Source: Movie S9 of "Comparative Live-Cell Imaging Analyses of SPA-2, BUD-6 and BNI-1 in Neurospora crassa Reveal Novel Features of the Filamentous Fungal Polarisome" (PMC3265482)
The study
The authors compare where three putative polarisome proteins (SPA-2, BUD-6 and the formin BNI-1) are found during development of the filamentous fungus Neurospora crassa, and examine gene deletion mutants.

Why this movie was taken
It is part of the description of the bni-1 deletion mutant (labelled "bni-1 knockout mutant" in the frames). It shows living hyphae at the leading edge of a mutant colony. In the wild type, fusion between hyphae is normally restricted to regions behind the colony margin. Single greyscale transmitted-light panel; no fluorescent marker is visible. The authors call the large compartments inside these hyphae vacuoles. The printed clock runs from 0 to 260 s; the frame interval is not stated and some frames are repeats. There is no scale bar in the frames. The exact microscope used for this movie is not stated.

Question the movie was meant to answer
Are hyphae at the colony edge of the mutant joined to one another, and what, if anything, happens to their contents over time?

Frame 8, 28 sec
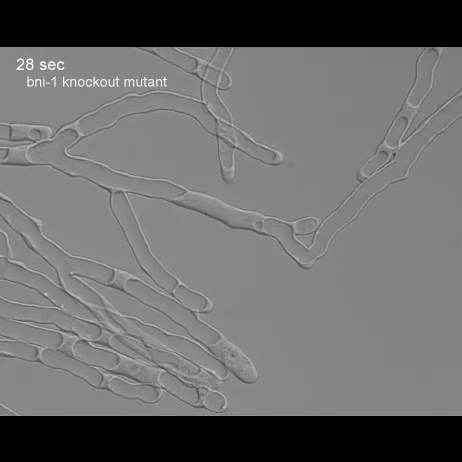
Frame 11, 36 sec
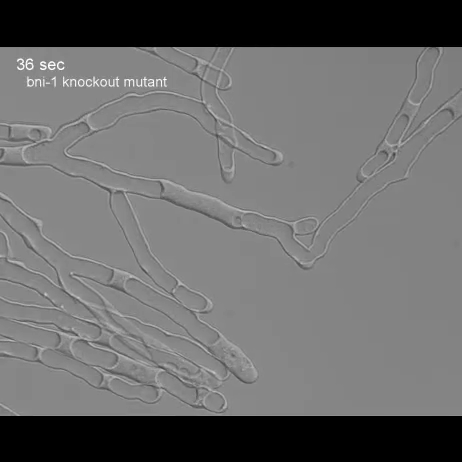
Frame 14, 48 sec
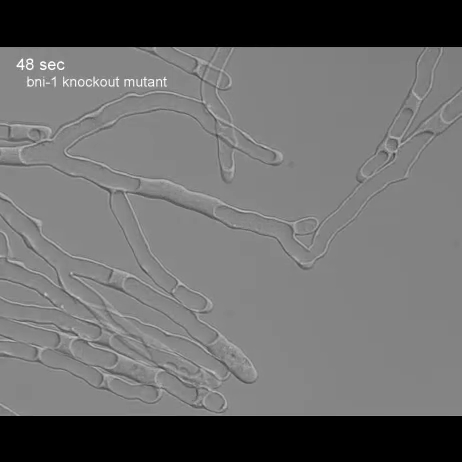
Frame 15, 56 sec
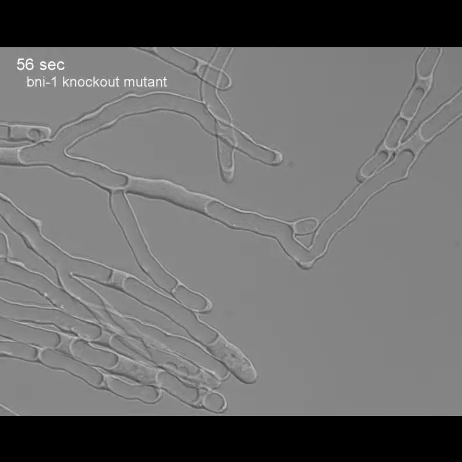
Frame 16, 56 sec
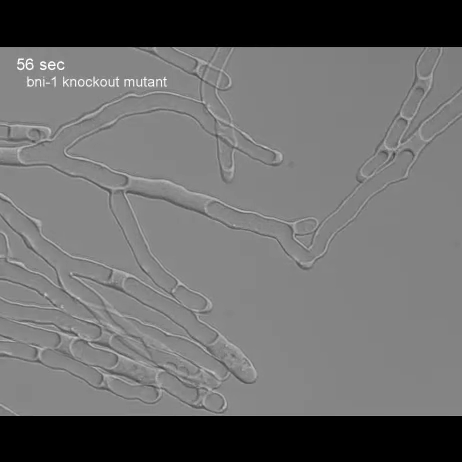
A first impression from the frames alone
A side contact may act as an intermittent pore that makes a chain of vacuoles. Seen: in two episodes (about 28-60 and 200-240 s) a small round vacuole appears beside the contact, swells to span the tube, and pushes the vacuoles behind it rearward while the tip vacuole stays put. The second episode starts as a cytoplasmic partition in the adjoining hypha reaches the contact. In the first, the partition's arrival is followed by cytoplasm appearing beside the contact. Inference: a narrow fusion pore passes whatever lies against it and may be blocked by vacuole membrane in between. The bead-like row already present at 0 s could then record earlier episodes, as in a droplet maker. The row's origin is a guess.

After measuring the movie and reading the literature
Fungal fusion pore passes vacuole and cytoplasm intermittently
At one side-by-side contact between two mutant fungal threads, vacuole entered one thread in two bursts, each with cytoplasm arriving as a plug passed in the neighbour, and with over two minutes of near stillness between, which points to an open pore that passes whatever lies against it.

What cannot be shown comes first: the pore is not resolved, no tracer was used, and everything rests on one contact in one movie. Two episodes were seen there.

Hyphae of this mutant hold long vacuoles separated by plugs of cytoplasm, so moving contents can be followed without dye. In a short-tipped hypha lying against a neighbour, the tip vacuole stays put while the row behind it moves rearward in two bursts. In both, a small vacuole appears at the same spot, grows to fill the tube and pushes the row back. In the first, cytoplasm then enters and separates the new bead from the contact; in the second, cytoplasm enters first and the new vacuole remains against the contact to the end. So complete bead formation was seen once.

As plugs in the neighbour pass this spot they shrink, 2 of 2. In the first episode the receiving side gains what the neighbour loses, within error (ratio 1.23, range 0.82-1.88), although within the single fastest step gain exceeds loss (3200 against 2000 px3). The second episode's balance is too uncertain to count. Two plugs followed elsewhere kept their length. An open connection passing both cytoplasm and vacuole is therefore likely (0.88), as an inference from geometry.

Why transfer stops and starts is untested, and the evidence is mixed. For a block at the pore: at 176-196 s contents downstream ran at about 3 um/s while the row was nearly still. Against: during 0-84 s the row tended to move when flow in the main hypha rose and to stop when it fell (correlation 0.65 over 18 dependent steps), so off-screen or network pressure may set the timing. Nor is an arriving plug a general trigger, because the first burst began while the plug was still upstream. That the beads already present at 0 s arose this way remains a guess.

The paper already states that vacuoles pass through fusion pores in this movie, and Fig 10B marks this hypha's tip; transfer occurs about 20 um behind that mark. Fig 9 and Fig S1 describe the strain and show nothing of this. The opened papers on streaming and septal pores describe bulk flow but, in the passages read, no vacuole cutting. What remains new is a measured detail: alternating, stop-start passage at one contact. A soluble tracer, and a longer movie counting beads against passing plugs at several contacts, would decide whether it behaves like a droplet maker.

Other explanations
1. Stop and start set by network or off-screen pressure, not by the pore. For: a check correlation in episode 1. Against: fast flow with a nearly still row at 176-196 s. About 0.5; not separable; does not touch the open connection.
2. Vacuoles form or swell inside a closed hypha. For: they begin as small circles; the gap changed somewhat before the partition arrived. Against: the partition's loss and the other side's gain occur together. About 0.07.
3. Overlap or focus illusion. For: one plane, pore unresolved, wall break judged by eye. Against: the row is physically displaced. About 0.04.
4. The connection is an old branch point, not a fusion. For: acute Y, fusion not filmed. Against: the authors mark a fusion at this pair of hyphae (tip). About 0.15; transfer unchanged.
5. Video artefact. Repeats and faded walls do not explain movement of sharp edges over many frames. About 0.01.

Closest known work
PMC3265482 (the source; passages and Figs 9, 10, S1 opened) is nearest: vacuoles pass through fusion pores in this very movie. Left as new: at 1 contact, alternating vacuole and cytoplasm, stop-start transfer, one separated bead, one volume balance, and a position behind the marked tip.
PMC2694278 (opened): fast streaming in Neurospora and open septal pores; bulk flow is the same, but no vacuoles or fusion pores in the passages read.
PMC5745230 (opened): bulk flow moves organelles between Neurospora cells and may flush Woronin bodies into septal pores; different organelle and pore, no vacuole splitting in the passages read.
PMC10964749 (only its opening seen in search): mycorrhizal anastomosis.
Nine searches gave no report of a fusion pore cutting vacuoles into a chain; non-open literature was not reachable.

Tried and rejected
Partition arrival as a general trigger: fails in 1 of 2. Transfer at the tip contact marked in Fig 10B: partition keeps its length there. Episode 2 volume balance: too uncertain. Pore blockage as the only cause of the pause: weakened by the network-flow correlation. Three other marked contacts viewed in 8 frames each: no bead chain seen, a glance and not a measurement; at the V junction partitions and vacuoles pass freely. Episode 2 cytoplasm at f57-61 (2250-2500 px3) exceeds the estimated loss; neighbouring vacuoles had rearranged by then, so it was not used, and it counts against a clean balance.

